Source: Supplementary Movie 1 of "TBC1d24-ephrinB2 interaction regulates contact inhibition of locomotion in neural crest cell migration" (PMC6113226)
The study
The authors work with cranial neural crest (CNC) cells of Xenopus (frog) embryos and test what TBC1d24, a putative Rab35 GTPase-activating protein, does in their migration. They lower TBC1d24 with a morpholino (MO) and add back morpholino-resistant RNA for the normal or a mutant protein.

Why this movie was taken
It is the single-cell collision assay. MOs and RNAs were injected with green fluorescein dextran, a lineage tracer that marks the injected cells and reports no particular protein, into one blastomere (D.1.2) at the 16-cell stage. CNC tissue was later dissected, briefly dissociated and cultured on fibronectin; confocal time-lapse, one frame per 1 min (file frames may be repeats). Labelled panels, top row from left: Control MO; TBC1d24 MO; TBC1d24 MO + TBC1d24-WT (normal protein). Bottom row: left blank; middle TBC1d24 MO + deltaD; right TBC1d24 MO + deltaF. DeltaD and deltaF each lack a different short stretch of the TBC domain. Yellow arrowheads mark cell-cell contacts. No scale bar or clock is visible in the frames supplied.

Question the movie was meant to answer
How do CNC cells behave when they meet, how long do they stay in contact, and does this differ between conditions?

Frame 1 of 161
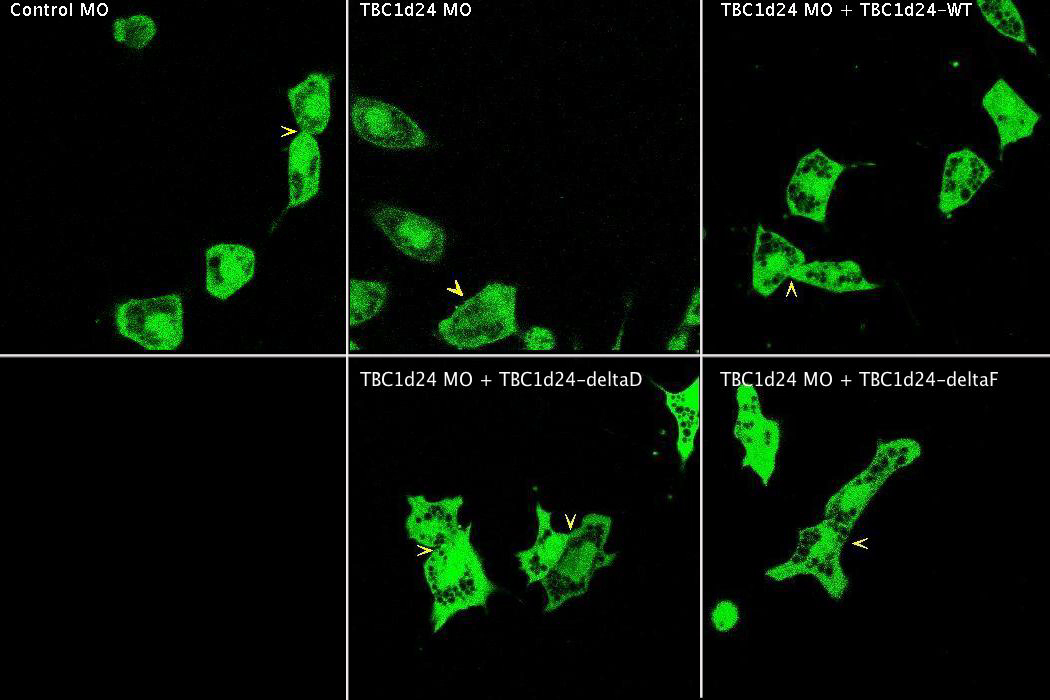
Cranial neural crest cells are migratory mesenchyme, crawling here on fibronectin, which their integrins grip while Rac-driven actin protrusions pull them forward. In earlier work, colliding crest cells show contact inhibition of locomotion: N-cadherin at the contact suppresses protrusion and Rac1 there (PMC2913244), Wnt-PCP signalling activates RhoA-ROCK, which is needed for separation (PMC4552721), and each cell repolarises and leaves. Eph/ephrin signals drive the same response in cancer cells and could also act here. Rab35 controls endosomal recycling and keeps cadherins at the surface of other cells. Losing its putative GAP, TBC1d24, could therefore alter how contacts form or dissolve, and the deltaD and deltaF rescues test which parts of the TBC domain matter.

Dextran fills the cytoplasm and excludes round inclusions, probably yolk platelets; the brighter central area in many cells is probably the nucleus. Most cells are spread and angular, many with tapered processes, so they are attached and apparently polarised. Marked control and WT-rescue pairs touch at narrow junctions, each with one partner extended away from the contact. DeltaD pairs share broader borders, clearest where the partners' dextran loads differ, and the deltaF cells form an elongated chain. In the MO panel, I cannot resolve two cells at the arrowhead. The contacts' ages are unknown, so their width cannot yet reveal persistence.

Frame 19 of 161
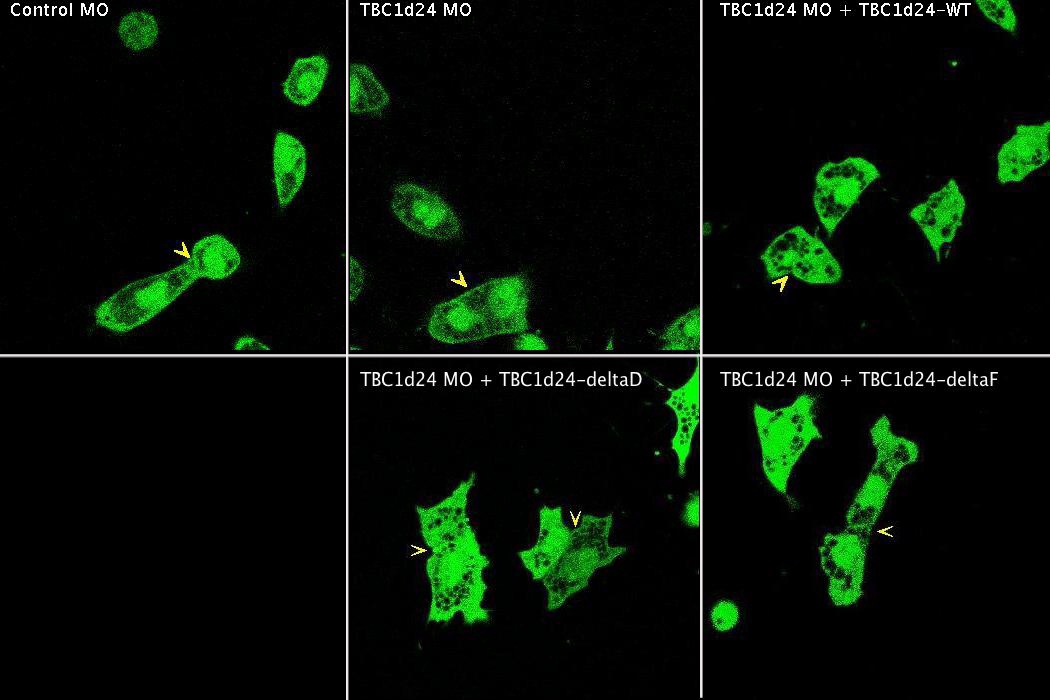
The control cells complete one separation and start another encounter, the cycle expected of contact inhibition of locomotion. The first pair's junction thins to a point, then opens, and both cells shorten and move apart. Probably RhoA-driven contraction pulled against a weakening adhesion. Meanwhile a neighbouring cell extends toward a rounder one and touches it, so the arrowhead now marks this new contact.

The TBC1d24 MO object now shows two bright, probably nuclear areas in one continuous outline. It is probably two cells pressed broadly together, though one binucleate cell is possible. A further MO cell, partly cut off by the field edge, presses against one corner of this object, an unmarked contact that is already shrinking.

The WT-rescue pair has not separated; its partners drew closer, withdrew their tapered processes and widened their contact, so broadening alone does not predict failure to separate. Both deltaD pairs keep their broad borders while their free corners still reshape, which suggests that protrusion continues without separation. The deltaF chain also holds, although its upper cell forks its far end and its lower cell pulls in its own forked end. Only the control has separated so far, too few events to compare conditions.

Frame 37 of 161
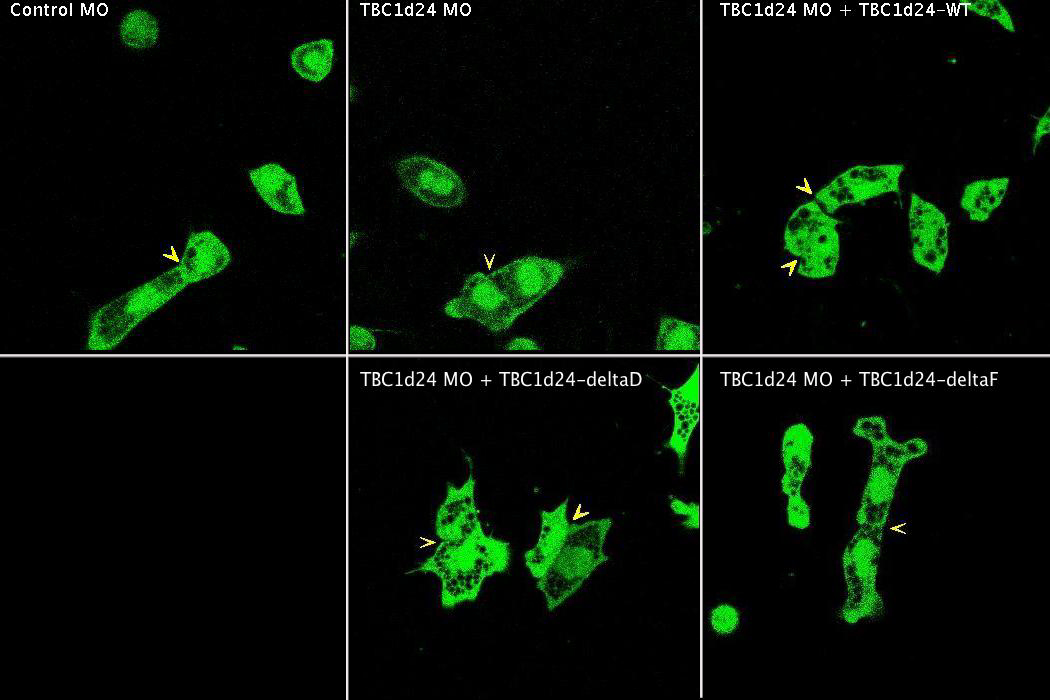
The marked pairs hold on while reshaping and extending their free ends, so adhesion and motility are acting together. In the deltaF chain, the upper cell draws its forked end into two longer blunt lobes while the lower cell narrows and lengthens the opposite way, yet the junction holds. This suggests outward traction that is not enough to break the adhesion. An uncontacted deltaF neighbour also collapses from a broad polygon to a narrow body, so not all shape change here needs contact.

The MO pair now shows a notch and a boundary between its two probable nuclei, supporting two adhering cells over one binucleate cell. It has also let go of the cell at the field edge: the corner contact opens to a clear gap. MO cells can therefore release a small, short-lived touch while keeping a broad one. Both deltaD pairs persist.

In WT rescue, a third cell touches the original pair, then elongates away while keeping a narrow link, as early repolarisation would predict. The original pair remains joined. The second control contact also persists, although its rounder partner spreads, so control encounters are not always brief over this interval.

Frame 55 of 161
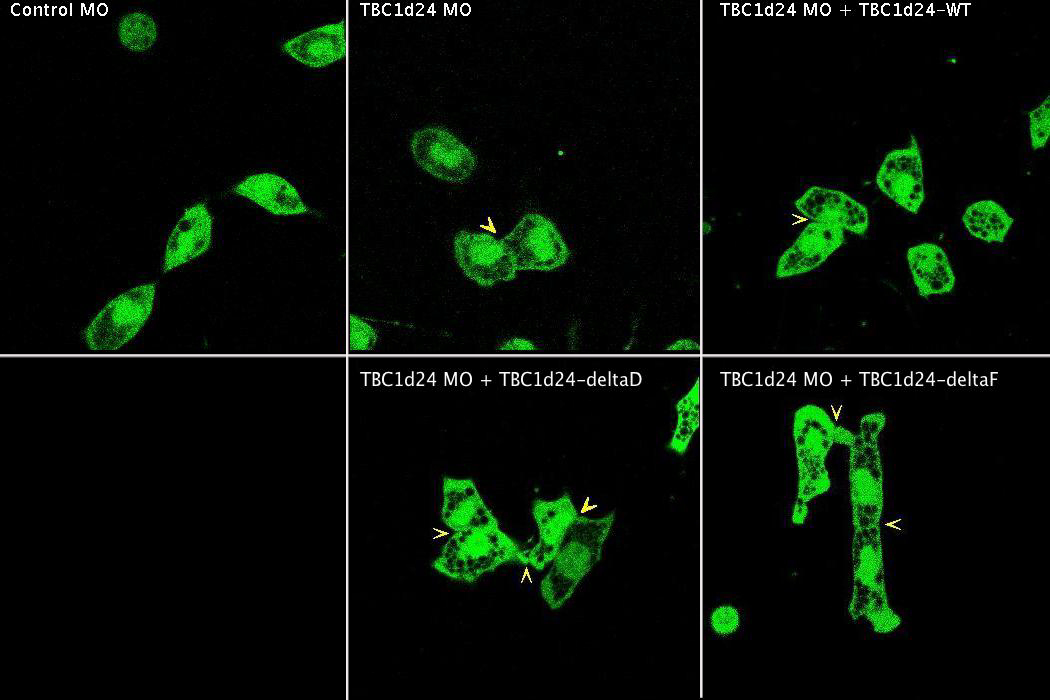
The control and WT-rescue cells release partners, while the MO, deltaD and deltaF cells keep theirs and the mutant rescues add new ones. The second control junction, in place since about frame 19, thins to a point and then loses its arrowhead. Both cells become spindle-shaped with tips still almost touching, so separation looks like retraction from a shrinking adhesion. The third WT-rescue cell breaks its link and moves off with a new tapered process, while the original pair stays joined but its lower partner elongates away.

The MO pair rounds up and deep notches appear on both sides of the junction, now making two cells almost certain, yet a substantial contact holds. A deltaD cell extends a lobe into the neighbouring pair, and a deltaF lobe meets a neighbour; neither touch has yet ended, though the deltaD bridge is narrowing. Protrusion therefore persists, and the deficit, if real, is probably in contact release, perhaps through altered cadherin recycling, which dextran cannot report.

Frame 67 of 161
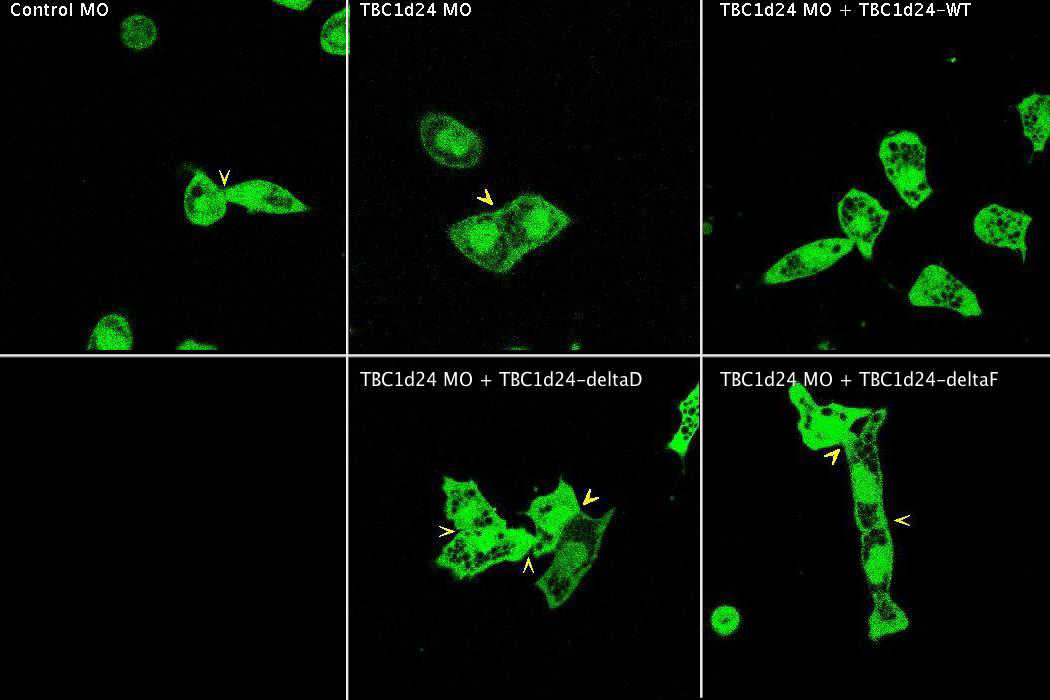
The WT-rescue cells now let go of the long-lived contact that the MO and mutant-rescue cells keep. The original WT pair still shares a broad junction midway through the interval, then narrows it quickly to a tip and loses its arrowhead. One partner becomes a spindle, so tension along its axis probably peels a weakening adhesion. Normal TBC1d24 thus appears to permit release, though this pair stayed broadly joined from frame 1 into the 60s, longer than either control contact that has opened so far, and its true age is unknown.

The middle control cell leaves its lower partner, rounds up and meets its other neighbour, continuing the touch-and-release cycle.

The MO pair respreads and fills its notches, so its earlier rounding was not the start of separation. The deltaD bridge, which I had called narrowing, becomes blunter and persists. The deltaF neighbour retracts its tail, extends a lobe away from the chain and yet gains a second apparent attachment. It can evidently repolarise without detaching, which favours a release defect over lost motility.

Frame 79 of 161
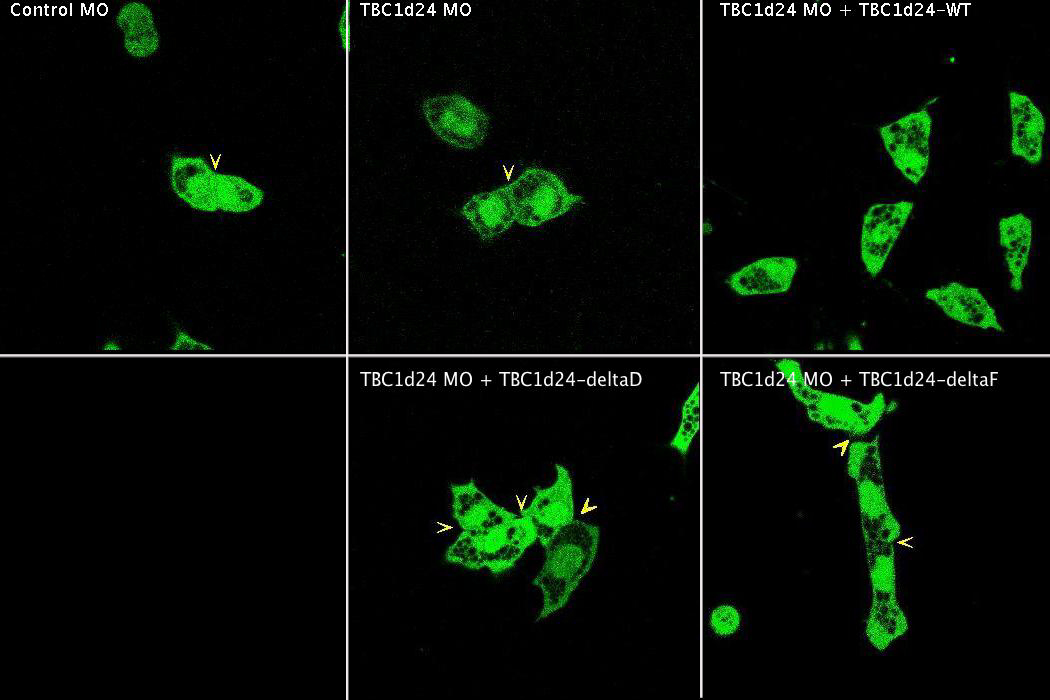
The WT-rescue cells complete their separation and disperse: the spindle-shaped partner shortens as it moves away, consistent with recoil after release, and its former partner re-forms as a tapered cell. All the rescued cells in view now stand apart.

The control pair instead broadens its point contact into a wide junction as the right-hand cell pulls in its tail, so normal cells also pass through a close-adhesion phase. A round control cell elsewhere becomes bilobed, possibly dividing. The MO pair notches again but holds.

The deltaD cells draw their bridge shorter and close the gap between the pairs, making a compact four-cell cluster. In deltaF, the neighbour first closes the space between its two attachments, then pulls most of its body off the chain. A dark gap opens, crossed by dim strands, and a small tip of the upper cell still shows on the neighbour's far side. Release is therefore under way in deltaF cells but not complete, while the chain's own junction persists.

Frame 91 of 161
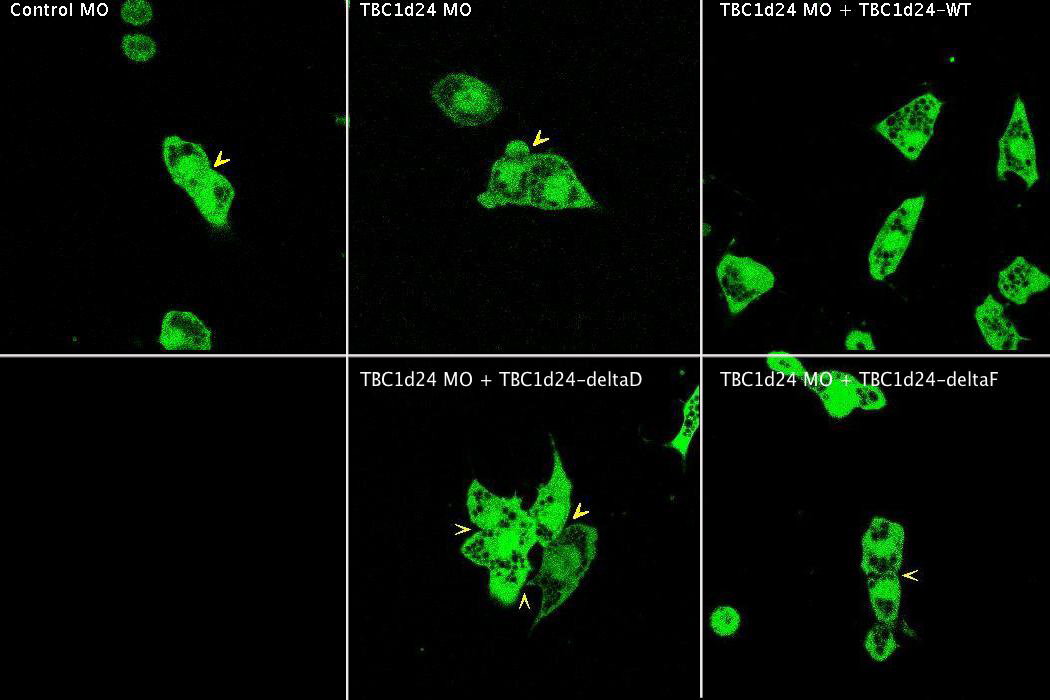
The deltaF chain releases its neighbour completely and then shortens by about a third, as expected if it had been stretched between its two ends. Only faint strands remain midway through the interval. Once they are gone, the upper cell's freed end pulls back sharply, while the chain's lower end barely shifts and the lower cell pinches into a body and a round lobe. Elastic recoil and active contraction would both fit, because the shortening falls between two successive images. The chain's own junction survives, so deltaF cells can break a younger contact while keeping an established one.

The deltaD cells consolidate instead: the left pair extends a lobe downward to meet the dimmer cell, adding a second touch that encloses a gap, and the original bridge still seems present although its arrowhead is gone.

The MO pair stays joined while one partner pushes out rounded, bleb-like lobes, probably from cortical contraction. The control pair also stays broadly joined. The bilobed control cell has become two round cells, supporting division. WT-rescue cells reshape separately, although two now come close together.

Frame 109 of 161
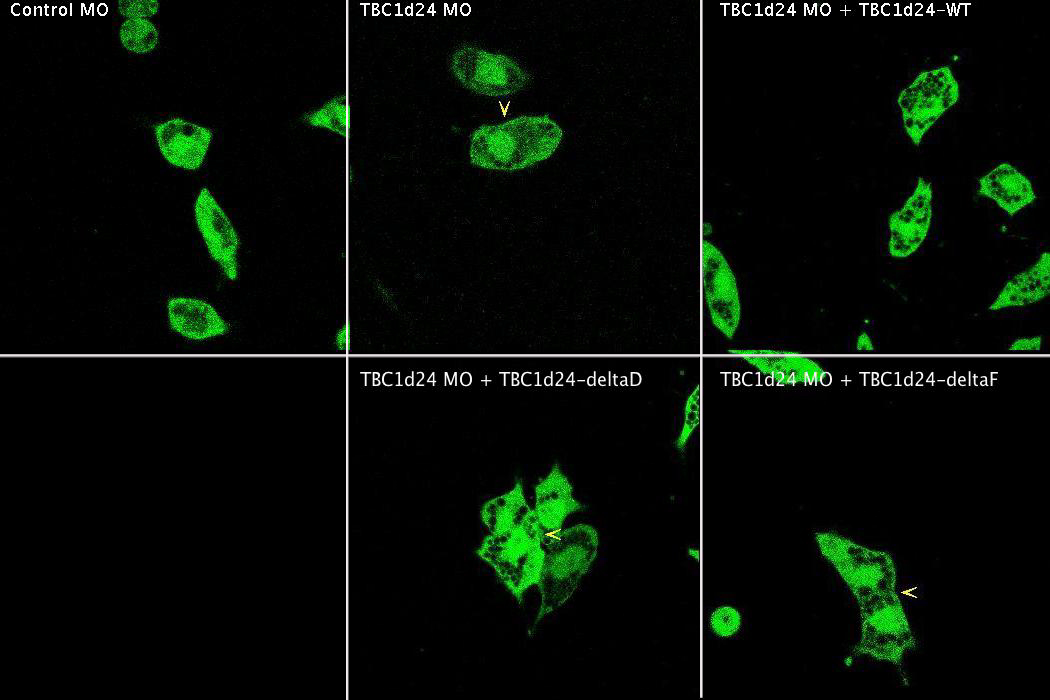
The control and WT-rescue cells again release partners, while the MO and deltaF cells keep theirs and the deltaD cells exchange borders. The broad control junction pinches to a neck, then a point, and opens as the lower partner lengthens into a spindle and pulls away. The pair's earlier broadening was therefore reversible, and tension probably again peels a shrinking adhesion.

Two WT-rescue cells meet at a narrow contact that shows in only one distinct image, then part, one leaving as a tapered cell. Unlike the first long-lived pair, this encounter suggests that normal TBC1d24 can restore rapid release, though it is a single event.

The MO pair withdraws its blebs and rounds into one smooth outline, so its members press closer together. The deltaD left pair meets the dimmer cell along a longer border, largely closing the enclosed gap, while the dimmer cell's older border with its first partner starts to peel open from the outside. The lower deltaF cell reabsorbs its pinched lobe, then both partners spread and protrude from their free ends while the junction widens. Motility thus continues without release, as expected if contact disassembly is impaired.

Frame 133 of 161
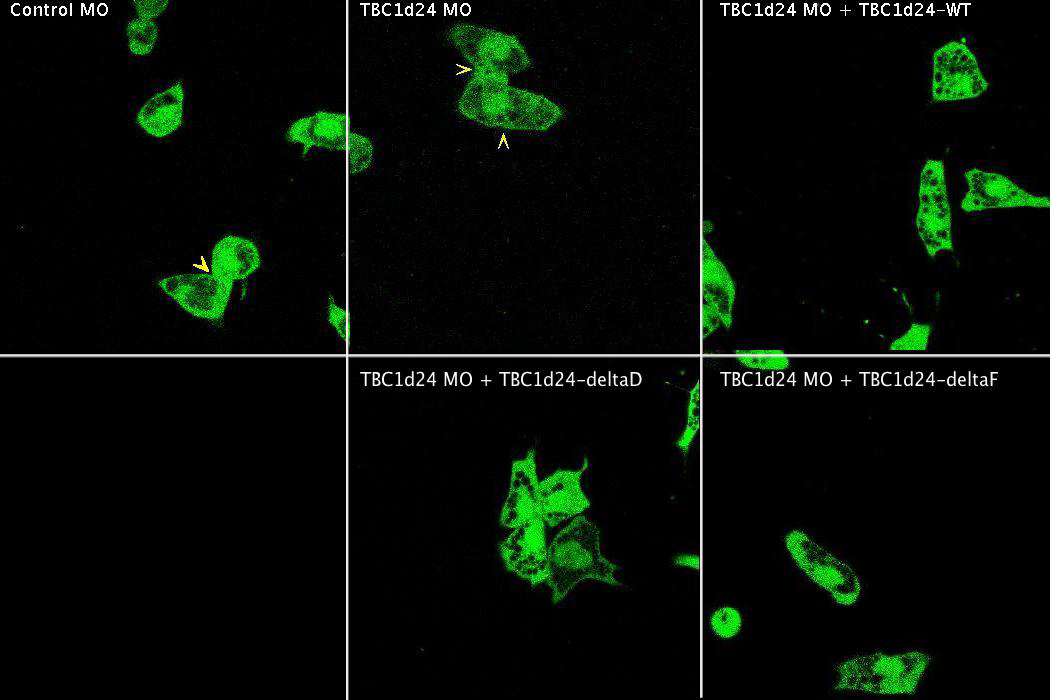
The deltaF cells finally break the chain's own junction, which had held since frame 1. The upper cell first stretches a long process away while the border narrows to a waist. The chain then parts between two successive images, and the upper cell shortens into a rod as its partner moves off. Traction probably overcame a weakening adhesion. Release in deltaF therefore comes late rather than never.

The deltaD cells also open one original contact without dispersing. The dimmer cell peels away from the partner it had held since frame 1, leaving a clear cleft along their whole border, but both cells stay attached to the left pair, and the dimmer cell's corner then reaches back to touch its old partner. The left pair stays joined while its border narrows to a waist. So a deltaD junction can dissolve, yet the cluster holds these cells within reach of each other.

The MO pair instead gains a partner while keeping its first: renewed bleb-like lobes reach toward the cell above, and one becomes a broad bridge, now the second marked contact.

The newly freed control spindle travels to its lower neighbour, touches at a point, then broadens the contact and rounds up, another encounter after prompt release. WT-rescue cells elongate separately.

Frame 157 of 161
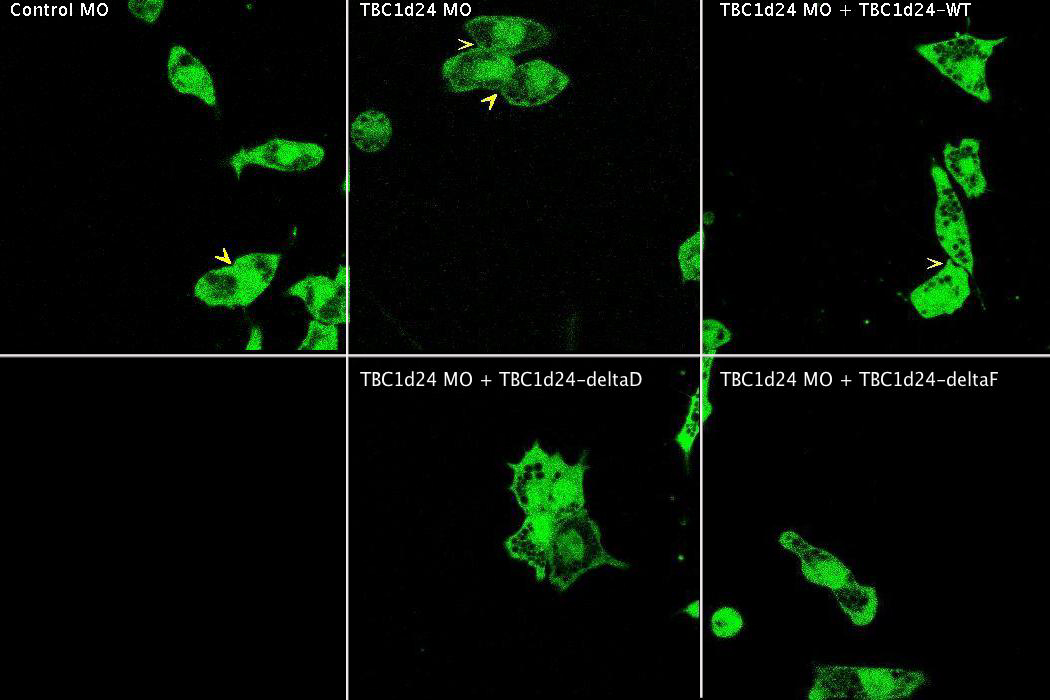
The WT-rescue cells run a full encounter within this interval, and one of them releases its first partner soon after meeting a second. Two cells touch, and the right-hand one withdraws its long tail as their border broadens. A lower cell then extends upward and joins the middle one. By the next distinct image the first contact, joined in only three, has opened into a clear gap and the middle cell is a spindle, still touching the lower cell at its tip. Pull from the new contact may have helped, but this second fairly prompt release supports restored contact turnover.

The control pair rounds up and stays joined, so control contacts vary in duration. The MO cells keep both contacts, although a deep cleft now narrows the original one; similar notches refilled earlier, so I would not call it release. The deltaD cells tighten instead: the two upper cells close the gap between them into a broad border, and the dimmer cell seals the cleft with its original partner, so their separation did not last. The freed deltaF cell grows a thin process and a waist without any visible partner, so constriction there need not reflect pulling on a contact.

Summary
Neural crest cells pull on fibronectin with protrusions while adhering to neighbours, so a contact lasts until traction and contraction overcome its adhesion. In earlier work, contact inhibition of locomotion drives that release. Times are file frames. The file holds only 27 distinct images, each for six frames, so events are timed to about six frames. Nominal spacing is one minute, but a control cell divides within two image steps, so real spacing may be longer.

Control cells cycled through touch and release: the first pair had parted by 13, and a second and a third contact each lasted about seven images (13 to 54, 67 to 108). A fourth, begun by 121, still held at 157. WT-rescue cells released a third cell by 49 and their original pair around 67, then had two encounters of one and three images. The MO pair stayed joined from 1 to 157 and gained a third cell by 133, although it lost a small contact at the field edge by 31. Two deltaD pairs merged by 79 into one cluster; the right pair opened its own border by 127, stayed tethered through neighbours and rejoined by 157. The deltaF chain held a neighbour for about seven images (49 to 90) and kept its own junction until between 121 and 127. Cells reshaped in every condition, so motility was not abolished.

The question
Partly. Control cells meet, sometimes broaden their contact, then usually taper and leave (frames 13, 55, 79, 109). The MO pair stays together and gains a partner (1, 37, 133, 157). Normal TBC1d24 restores release (67, 79, 103, 157), although its first pair was slow. DeltaD cells remain clustered, with one border opening and resealing (1, 79, 127, 157), and the deltaF chain separates late (1, 121, 127). This favours prolonged contact when TBC1d24 is low, with both TBC-domain stretches needed for full rescue. However, ranges overlap: MO, deltaD and deltaF cells each release something, and the deltaF neighbour stayed about as long as two control contacts. Each condition shows few encounters, several contacts began before frame 1 or outlasted the movie, and cell density differs. Dextran also cannot reveal Rab35 activity or cadherin; persistent E-cadherin is one candidate, since it prolongs crest contacts (PMC4552721).

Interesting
First, the deltaF chain shortened by about a third in one image step when its neighbour detached (85 to 91), while its older junction survived. In normal crest, tension builds across contacts and cutting the cell-cell adhesion speeds separation (PMC5988567). The deltaF contacts may bear such tension and strengthen with age. I am fairly confident of the shortening, less that it was recoil, and much less of the strengthening. Traction-force imaging, laser cutting of contacts of known age and labelled cadherin could test it.

Second, MO cells made rounded, bleb-like lobes, and one apparently became the bridge to a new partner (91, 133). Cortical contractility might be raised, and blebs might seed adhesions. Confidence is moderate for the lobes and low for the cause. Actin and myosin reporters, mild myosin inhibition and bleb counts across conditions would help.

Third, deltaF-panel cells formed waists and lobes in an uncontacted neighbour (37), after release (91) and in a solitary cell (157). The mutant protein may disturb cortical or membrane organisation independently of contact, but sparse sampling or health could explain it. Confidence is low. Isolated cells at matched RNA doses, imaged with membrane, myosin and Rab35 markers, could test it.

